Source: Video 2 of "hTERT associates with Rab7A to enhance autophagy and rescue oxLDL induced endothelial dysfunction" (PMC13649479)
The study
The authors raise, lower or pharmacologically block hTERT in cultured human umbilical vein endothelial cells (HUVEC), some of them exposed to oxidized LDL, and examine endothelial function, autophagy and lysosomes.

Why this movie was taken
It is one of a pair of live recordings of lysosomes, one of untreated cells and one of cells given 5 µM MST312, a blocker of hTERT catalytic activity. The file has no caption and no treatment label; from the file order it is probably the MST312 recording, but this is not certain. Cells were incubated with LysoTracker Red for 30 min, and unbound dye was washed off before imaging. Red is LysoTracker, marking lysosomes; grey is most likely the label-free image from the microscope (Nanolive 3D Cell Explorer-fluo). Single panel. One frame every 5 min for 18 h; the printed clock runs from 0 to 1080 min. Scale bar 10 µm.

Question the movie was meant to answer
What happens to the lysosome signal, in amount and distribution, over 18 h in these cells, and does the appearance of the cells change?

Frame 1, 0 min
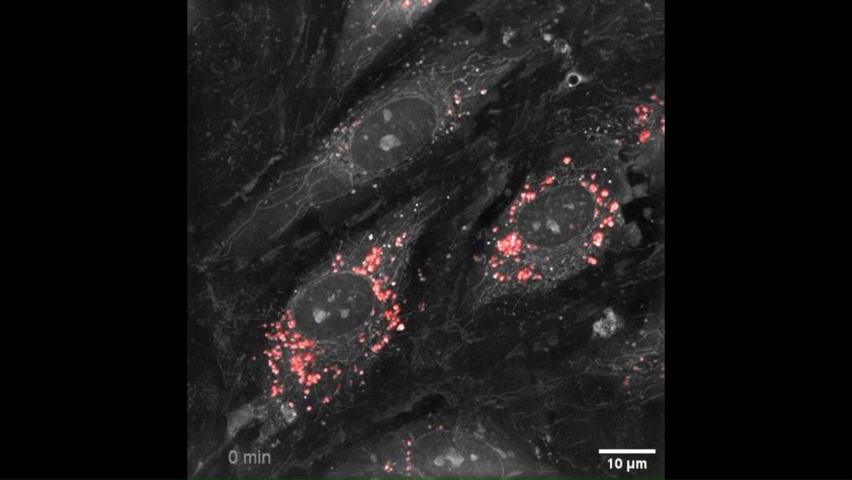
These are spread human endothelial cells, whose lysosomes digest material delivered by endocytosis and autophagy. A proton pump, the V-ATPase, keeps the lysosomal lumen acidic, and LysoTracker, a weak base, becomes protonated and trapped there, so its signal reports acidic volume and retained dye rather than lysosome number alone. Motors carry lysosomes along microtubules, dynein pulling them toward the nucleus and kinesins outward. The recording asks whether this pool changes over 18 h, probably with hTERT's catalytic activity blocked by MST312, though the treatment is not confirmed. Because free dye was washed off, later dimming could also mean leakage or bleaching.

At the start the cells look viable and in interphase: smooth oval nuclei hold dense nucleoli, and thin filaments, most likely mitochondria, extend through the cytoplasm. The two central cells carry many LysoTracker-positive lysosomes, packed in perinuclear clusters with few toward the periphery, whereas the elongated neighbour above them has only a scattering. Cells therefore differ in acidic load from the outset, perhaps through differences in age, uptake or autophagy. Small, dense granules without LysoTracker are probably lipid droplets. With drug timing unknown, this frame cannot show whether any of this is a response to treatment.

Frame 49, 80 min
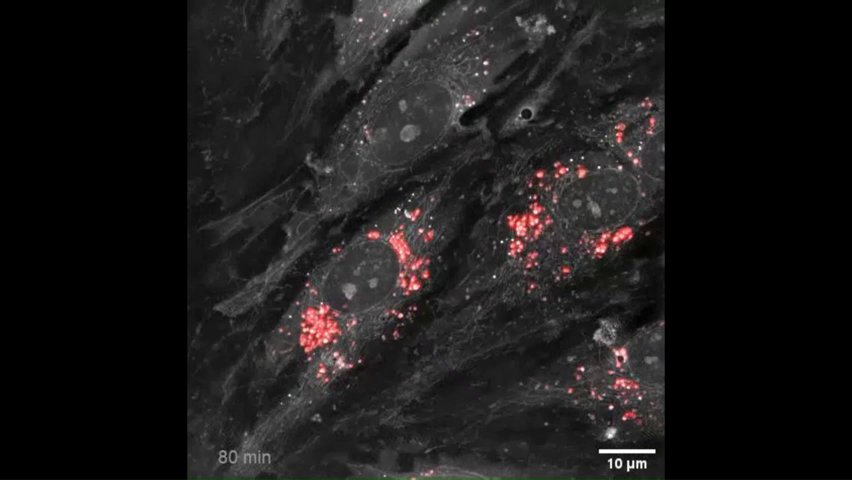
The two lysosome-rich cells are gathering an already acidic pool into fewer, tighter groups as they migrate. In the left-hand cell, lysosomes stay loosely spread over the first hour, then pack into a compact mass behind the nucleus between 65 and 80 min, with a second group ahead of it. The right-hand cell's partial ring resolves earlier, by about 40-50 min, into groups on opposite sides of the nucleus. Dynein-driven transport and tethering between lysosomes probably contribute, although two groups argue against simple collection at one centrosome. Lysosomal signal shows no obvious loss, so the pool retains its dye and acidity; tight packing can itself look brighter.

Both nuclei advance roughly 7-8 µm in the same direction, more than the upper cell's, so migration may help reposition organelles. The upper cell remains lysosome-poor and remodels its thin margins, opening gaps beside its neighbours. All three nuclei remain smooth, with distinct nucleoli, so none looks to be dying. Without the paired recording, none of this can be assigned to MST312.

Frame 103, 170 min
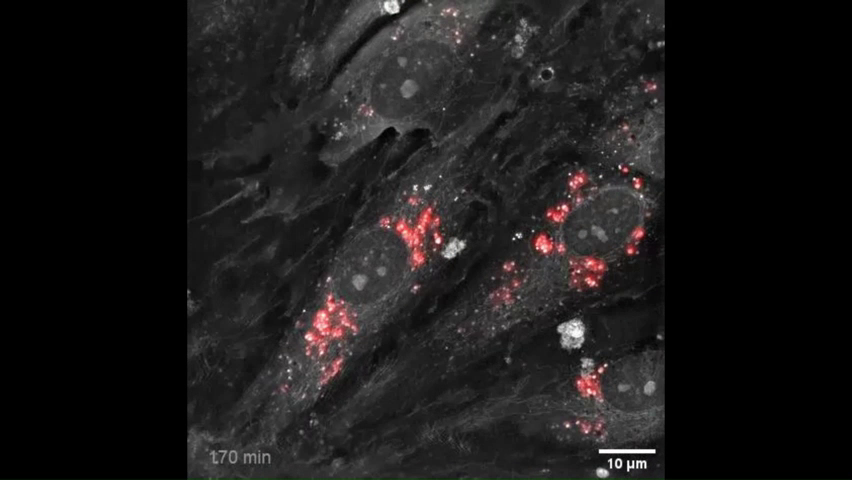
The cells keep redistributing their lysosomes, and the tight packing noted at 80 min now looks reversible rather than like progressive collapse. In the left-hand cell, the rear mass loosens by 110 min and strings out toward the tail, then draws back into an elongated group, while the front group stays against the nucleus. Alternating dynein and kinesin transport would explain this. The right-hand cell breaks its large cluster into several compact clumps around the nucleus and leaves a dimmer group toward its tail by about 125 min. Those outlying lysosomes turn crisp and bright again at 135 and 145, when spots sharpen across the field and the upper cell's few lysosomes also reappear. Their dimming is therefore probably focal depth more than lost acidity or dye.

The upper cell migrates away, its nucleus moving about 8 µm as its rear margin retracts into scalloped arcs, probably by actomyosin pulling between remaining adhesions. The left-hand nucleus advances until about 125 min, then slips partly back, so lysosomes rearrange without steady migration. The nuclei remain smooth and intact, with no sign of death.

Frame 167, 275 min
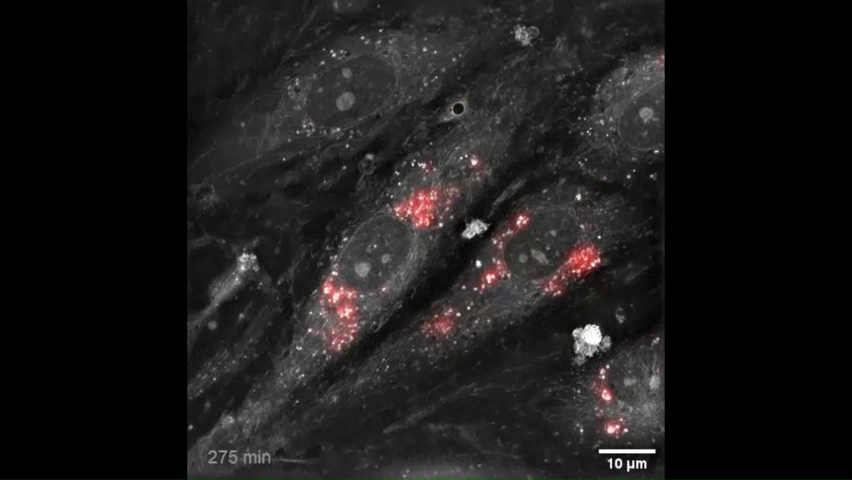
The lysosome-rich cells keep most of their LysoTracker-retaining pool beside the nucleus, but its arrangement continues to change. In the right-hand cell, lysosomes line the nucleus in arcs, and the arc on the side away from the tail becomes the largest mass by 260 min. Its nucleus also moves about 11 µm back toward the tail, so nuclear movement probably contributes alongside motor transport. At 185 min alone, lysosomes appear strung along the tails of both rich cells, and the upper cell shows a dozen or so labelled spots. The focal plane probably dipped for that one time point, so peripheral lysosomes persist outside the usual view. The discrete spots blur into hazy clusters afterwards, which fits a plane lying above them and does not show leakage. Total LysoTracker signal nevertheless falls by about a fifth over this interval, and focus, bleaching and dye loss cannot be separated.

The upper cell keeps only faint traces until 265 and none by 275, while its refractile granules remain. Its nucleus slides about 11 µm and its scalloped margin disappears, probably through respreading. Nuclei remain intact.

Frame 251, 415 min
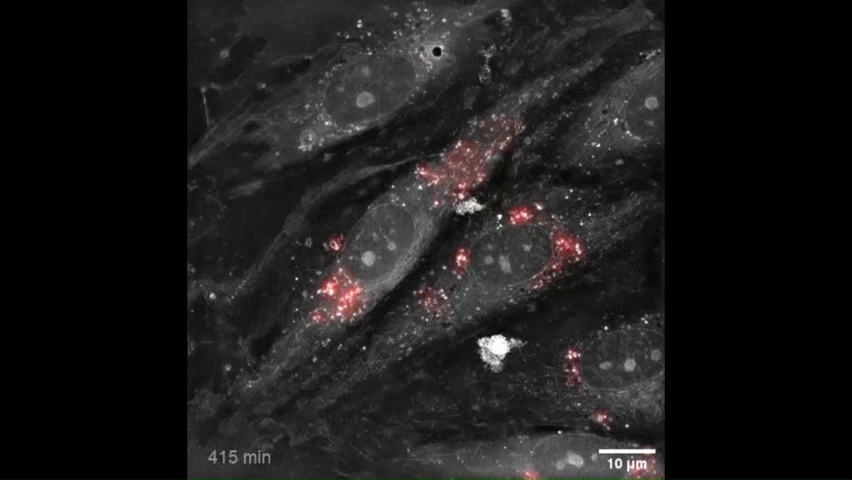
The left-hand cell now sends its front lysosome group outward while its rear group stays packed against the nucleus, so the two pools behave independently. The front group loosens between 300 and 320 min and moves from about 12 to 23-25 µm from the nuclear centre by 370-405, then draws back to about 20 µm by 415. The nucleus barely moves, so nuclear displacement cannot explain this. Kinesin-driven transport is probably involved, or cytoplasmic flow into the lengthening front. The rear group holds its LysoTracker signal while the front dims, which argues against uniform bleaching.

In the right-hand cell, lysosomes form compact clumps around the nucleus. The largest divides by 345 min, rejoins by 390, then spreads into an arc, so clustering remains reversible. The nucleus shifts about 5 µm tailward. This cell loses nearly half of its measured signal, mostly from the tailward side, and the whole field loses about 40%. Partial loss of acidity or dye, bleaching and focus could each contribute.

At 315 min alone, spots sharpen in all cells and the upper cell again shows a few labelled lysosomes. Its missing signal is therefore at least partly focal depth, and its granules and nucleus stay intact.

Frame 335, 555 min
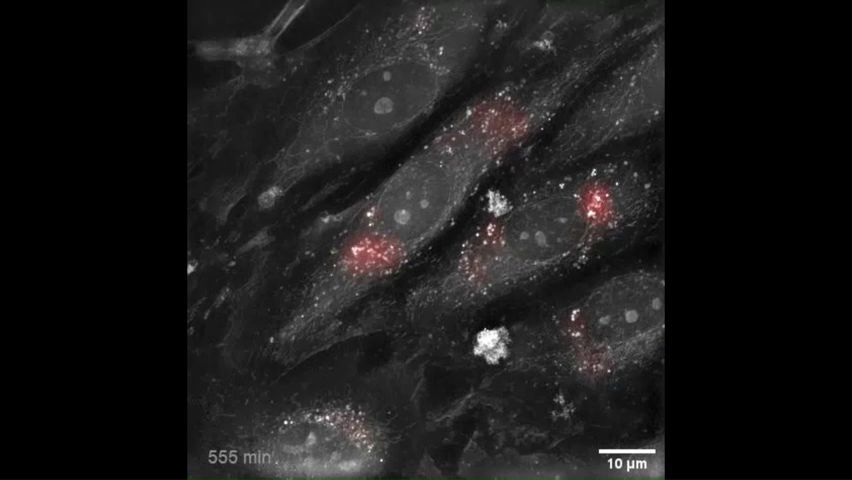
The two lysosome-rich cells now sort their lysosomes into one group ahead of the nucleus and one behind as they advance. In the left-hand cell, nucleus and rear group travel about 9 µm together, mostly between 440 and 510 min, so the cytoskeleton probably carries them as a unit. The front group, dispersed at 415, recompacts by 440, showing that its spreading was reversible. The right-hand cell's separate clumps give way to one leading cluster and a looser rear group by 440, while its nucleus moves roughly 7 µm forward.

LysoTracker fades most in the left-hand cell's front group and the right-hand cell's rear group by 555, although dense granules remain. The opposite groups keep more of their signal, so uniform dye loss is insufficient; local acidity, dye leakage or focal depth may differ. Across the field, however, the signal is now only about a third of that in the first two hours, a decline too broad to be local rearrangement. The upper cell regains faint signal far from its nucleus, weakening the case for lasting loss there. These three nuclei remain intact, while a weakly labelled cell with many dense granules enters from below.

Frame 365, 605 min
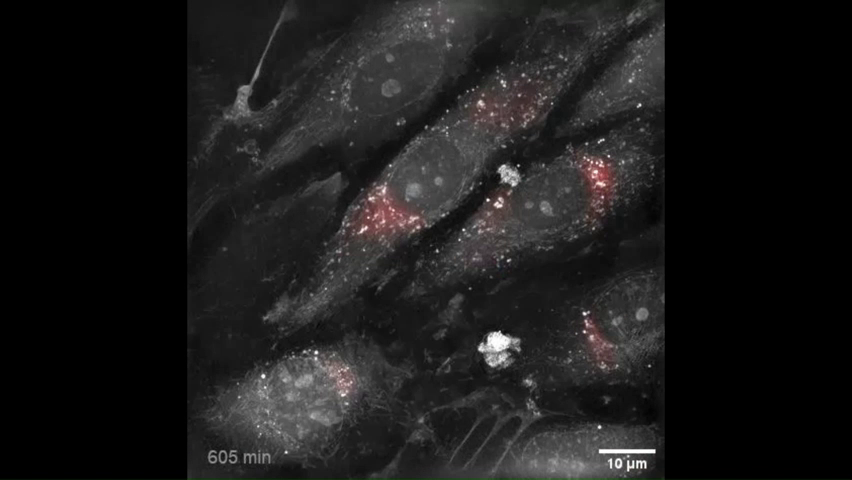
The two lysosome-rich cells keep advancing while their lysosomes mould around the nucleus. Each nucleus moves about 5 µm forward. The left-hand cell's rear group tightens into a crescent against its nucleus at 590 min, then opens into a triangular network by 600-605, while the tail loses its broad side margin, probably through actomyosin retraction. The right-hand cell's leading cluster stretches from a compact mass into a band beside the nucleus from about 570. Motor transport and nuclear pressure on the surrounding organelles could both contribute.

The left-hand front group regains signal by 590 and dims again by 605. Several cells brighten together at 590, so focus or acquisition probably contributes, weakening the case for local acidity loss.

The cell entering from below draws its sparse lysosomes into one juxtanuclear group and extends a thin ruffled margin toward the open space. It looks rounder and probably thicker than its neighbours, but does not visibly die. Neighbours pull back, leaving thin strands that probably remain adhered.

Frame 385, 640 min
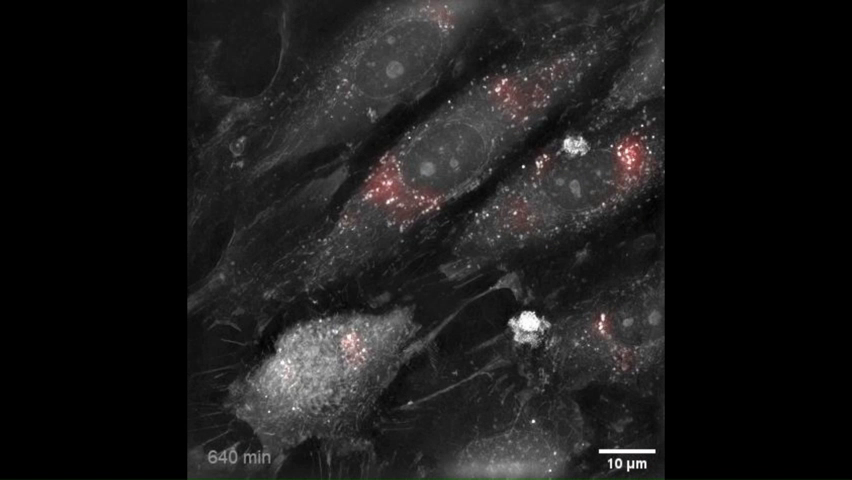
The cell that entered from below contracts and may be preparing to divide, while its neighbours continue to migrate. Between 610 and 630 min its nucleoli and nuclear outline grow indistinct, and by 640 its body is dense, sharply bordered and held by thin retraction fibres. Mitotic rounding with nucleolar disassembly would fit, but no condensed chromosomes are visible. Focus nearer the upper surface, or contraction from stress, could give the same picture. Its lysosomes now form a main group and a smaller one on the opposite side, so they still hold dye.

Both lysosome-rich cells advance their nuclei about 5-6 µm. In the left-hand cell the rear triangle opens into a crescent around the nucleus, and the front group brightens slightly at 640. The right-hand cell's leading band compacts by 625, while its dim rear group becomes distinct again. The upper cell also regains signal far from its nucleus. These recoveries argue against lasting acidity loss in those groups, but they are small: LysoTracker across the field is now under a third of its early level.

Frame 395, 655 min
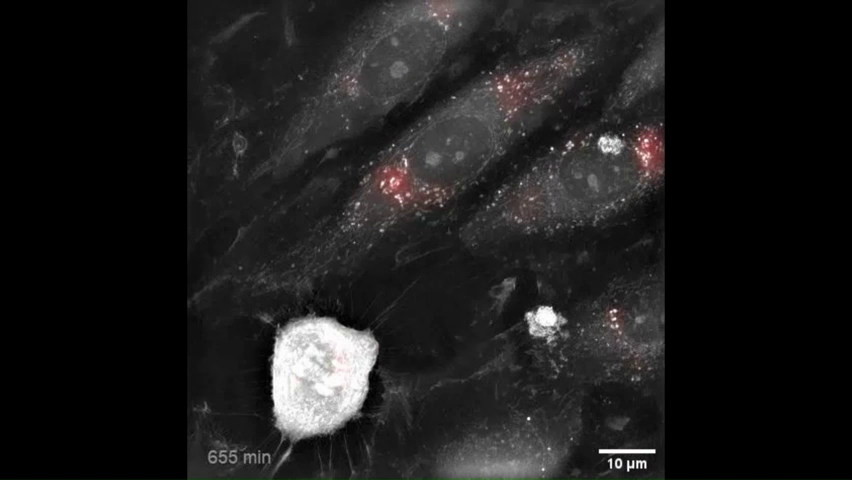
The cell that entered from below is now almost certainly in mitosis, which favours the division reading over stress contraction. Its body shrinks from about 33 µm long to roughly 20 µm across in 15 min, nearly all of it after 645, while retraction fibres keep it anchored. Cortical actomyosin and osmotic pressure probably drive this rounding. Dense rod-like bodies appear in its centre at 650 and become thick, irregular blocks by 655, fitting chromosomes condensed in prometaphase. No aligned plate is clear, and there is no blebbing or fragmentation to suggest apoptosis.

Its lysosomes remain LysoTracker-positive on opposite sides of the chromosomes, possibly near the spindle poles, where lysosomes gather in other dividing cells. The fading at 655 may be masking by the much brighter rounded body.

Meanwhile the left-hand cell repacks its rear crescent into a compact mass by 645-650, and the right-hand cell's leading cluster advances about 3.5 µm with its nucleus. If MST312 is present, it has not stopped this cell entering mitosis.

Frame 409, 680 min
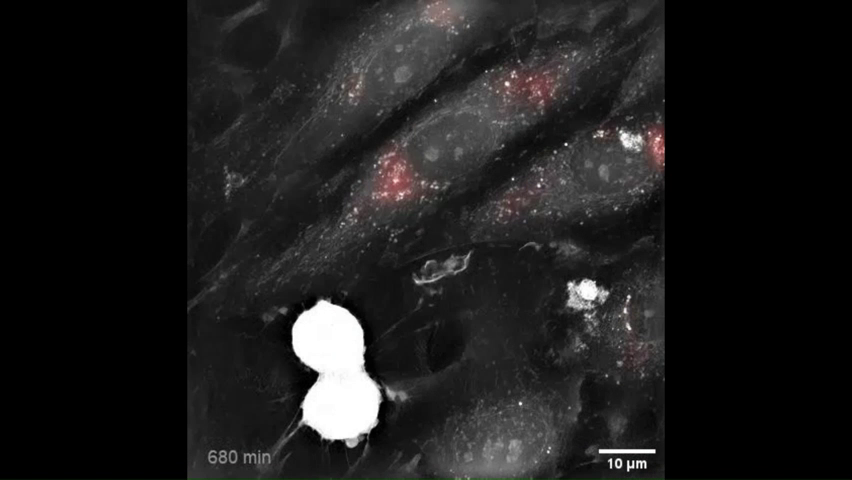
The rounded cell has divided, confirming mitosis. By 660 min its chromosomes probably form a plate seen edge-on: a dense band crosses the cell with paler zones, likely the spindle halves, on either side through 670. The body has lengthened slightly by 675, then is deeply cleaved by 680 into two similar lobes about 13 µm across, joined by a broad neck. The furrow lies in the plane of the band, as expected when the anaphase spindle activates RhoA and an actomyosin ring contracts. A bleb about 2 µm across bulges from the lower pole at 680, probably where cortical pressure rises as the ring closes. Saturation hides chromosome separation and the lysosomes' LysoTracker, so organelle inheritance cannot be read. One division does not test telomere maintenance.

A neighbour probably spreads a thin, ruffling lamella into the open space, narrowing the gap beside the dividing cell.

In the left-hand cell, the rear lysosome mass loosens and lengthens beside the nucleus while the front group spreads forward. Both stay clearly labelled, though dimmer than in the first hours. The upper cell shows a small LysoTracker group close behind its nucleus by 680. The right-hand cell's leading cluster is moving out of view, so its shrinking signal is not loss.

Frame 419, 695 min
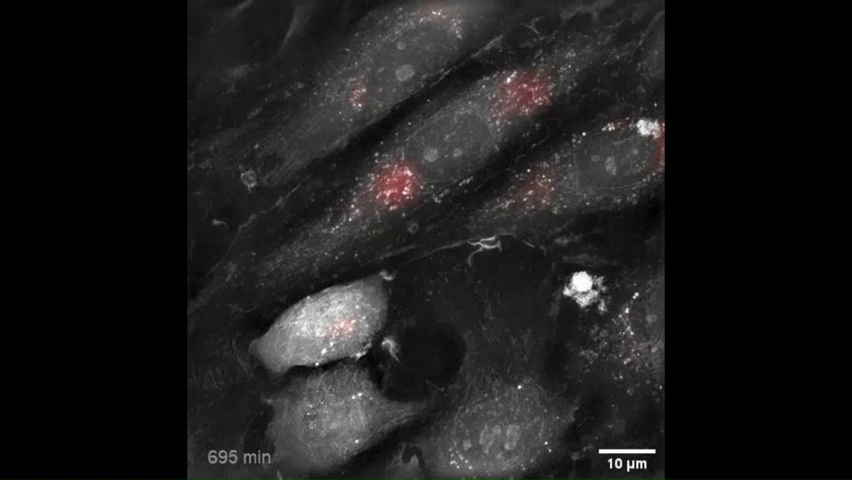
The dividing cell has completed furrow ingression, and its two daughters have begun to respread. By 685 min the broad neck has narrowed to a thin bridge between them, as expected when the contractile ring compacts the central spindle. Between 685 and 690 the daughters flatten abruptly, then extend pointed margins along the substrate, the upper one reaching about 25 µm by 695. Loss of mitotic cortical tension and renewed integrin adhesion probably drive this. By 695 a dark cleft separates most of their facing edges, but a fine bridge could persist, so abscission is not shown.

Flattening makes the lysosomes readable again. The upper daughter holds a compact LysoTracker-positive cluster beside dense, probably nuclear material, while the lower shows only faint signal at 690 and almost none at 695. Lysosomes thus retained dye through mitosis; inheritance may be unequal, although focus could hide some in the lower daughter.

In the left-hand cell, the front lysosome group recompacts while the rear stays strong.

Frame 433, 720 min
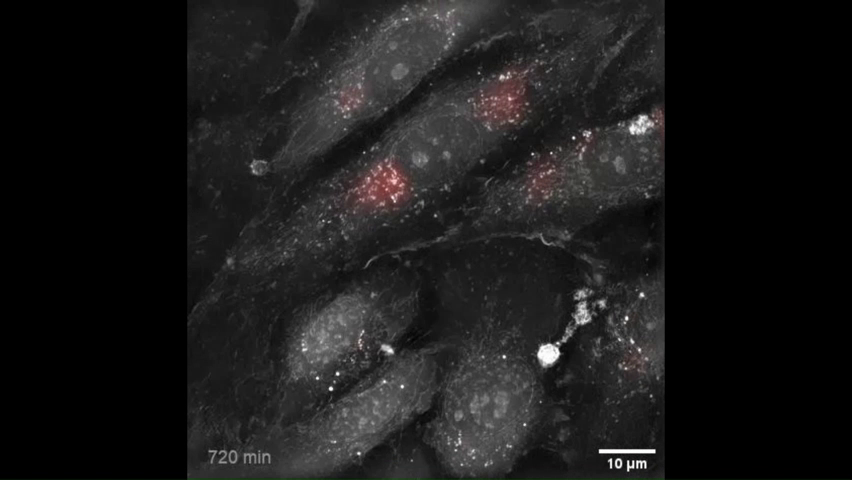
The two daughters are settling back into interphase, flattening and apparently rebuilding their nuclei. The lower one thins first, by 700-705 min, while the upper stays dense until about 710. By 720 both show oval, probably nuclear regions dotted with many small dense bodies. These fit nucleoli re-forming at several sites, which in other cells later fuse into fewer. A ruffled edge beside the daughters sweeps across the round gap at 705, and the gap is filled by 715-720, as expected for Arp2/3-driven lamellar spreading. The upper daughter's LysoTracker-positive lysosomes shrink to a thin line facing its sister; the lower still shows almost none. A small dense body in the cleft could be a midbody remnant or debris.

Nearby lies a granule-rich neighbour, a different cell from the one that divided and probably the one that spread the lamella. A dense, LysoTracker-negative body, perhaps cell debris, travels about 14 µm toward its nucleus, trailing a strand. Retrograde actin flow probably carries it.

The left-hand cell's nucleus slips back about 2 µm with both lysosome groups, which stay clearly labelled.

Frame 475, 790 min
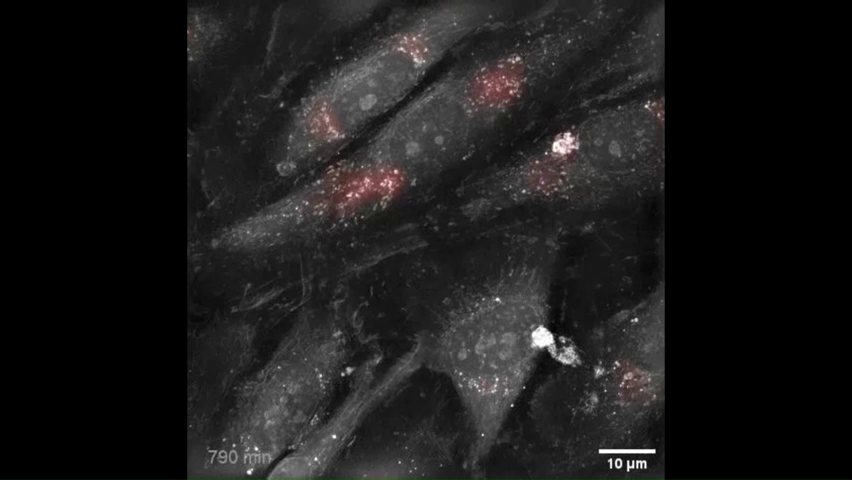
The granule-rich cell now polarizes and migrates into the space it had begun to cover. Its nucleus advances about 10 µm, and the rounded rear narrows into a pointed tail by 780-790 min, probably through actomyosin contraction around persisting adhesions. LysoTracker-positive lysosomes become clear behind its nucleus from 765, so an acidic pool is present, though weak.

The daughters flatten further and move apart. The lower one's tip stays nearly fixed beside the granule-rich cell while its body moves away, drawing out a long process. This looks more like an anchored trailing tail than outgrowth.

The upper cell slides about 7-8 µm back, and its LysoTracker groups at both ends of the nucleus, faint at 720, brighten severalfold by 765-790. Free dye was washed off, so the gain probably means lysosomes moving into view, dye exchanged between cells or renewed acidity; it argues strongly against permanent loss there. The left-hand cell's rear group, compact at 740, stretches into the narrowing tail.

On the right-hand cell, a dense body moves about 14 µm rearward, overlapping LysoTracker-positive lysosomes by 780. Retrograde surface flow or transport after uptake could explain this; overlap alone does not show digestion.

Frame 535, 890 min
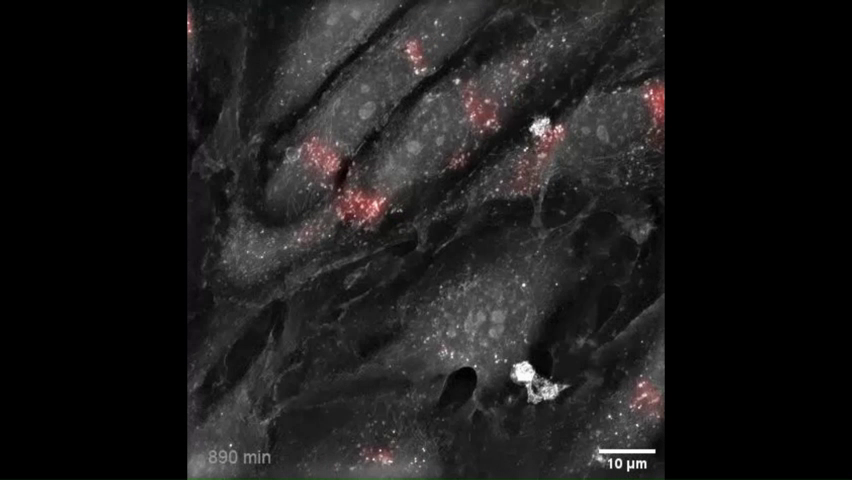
The granule-rich cell gives up its pointed tail and spreads broadly. The tail shortens by 820 min and the rear is rounded by 840, probably because adhesions release while cortical actomyosin pulls the tail in. Its nucleus moves only about 4 µm, and its weakly labelled lysosomes loosen into a sparse arc behind it. The attached dense body drifts about 7 µm rearward. The daughters leave view as the long process thins, and smooth-edged gaps open in the thin cell layer nearby.

The upper cell pushes its blunt end about 8-10 µm further the way it had been sliding, while its nucleus barely moves, and the left-hand cell's tail bends around it. That cell's rear lysosomes repack from a stretched group into a compact cluster at the narrowed tail base, and part of its front group draws back to the nucleus.

The right-hand cell's dense body separates from its lysosomes by 855-870, weakening the uptake reading. Labelled lysosomes persist after almost 15 h, but LysoTracker across the field is only about 40% of that in the first two hours, even after a partial rise since 780. Much of that rise comes from the upper and right-hand cells.

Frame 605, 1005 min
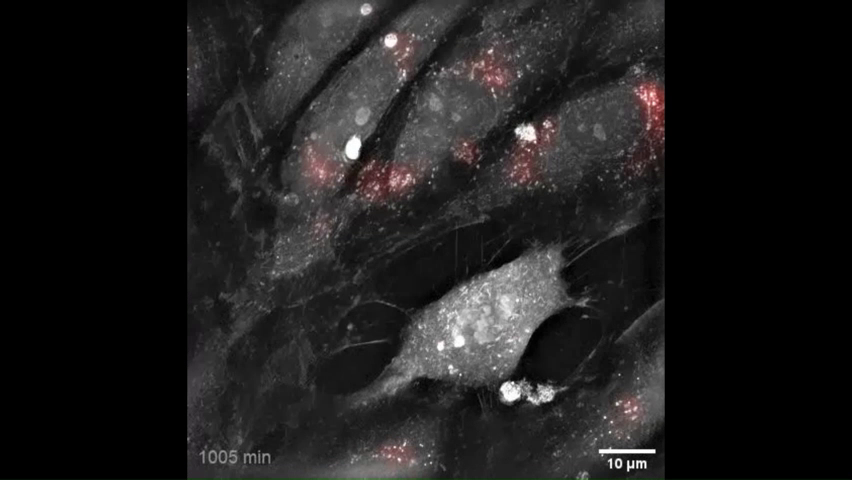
The granule-rich cell contracts and may be starting to round for division, as its neighbour did at 640 min. It rebuilds a tail by 965, then between 985 and 1005 becomes dense and sharply bordered, anchored by fine retraction fibres beside scalloped gaps, as expected if cortical actomyosin is pulling it in. Its nucleoli are still visible and no chromosomes are condensed, so mitosis is not shown; stress contraction remains possible. Its faint LysoTracker is no longer detectable, perhaps masked by the denser cytoplasm.

Dense, LysoTracker-negative spheres appear from about 900. One travels about 20 µm to overlie this cell by 985, just as it contracts; others reach the upper cell from 920. They could be apoptotic bodies or debris from elsewhere, but the view cannot separate attachment from engulfment.

The left-hand cell advances its nucleus about 9 µm. Its front lysosomes keep pace, its rear cluster broadens, and a small group tightens beside the nucleus. The main pools still retain dye.

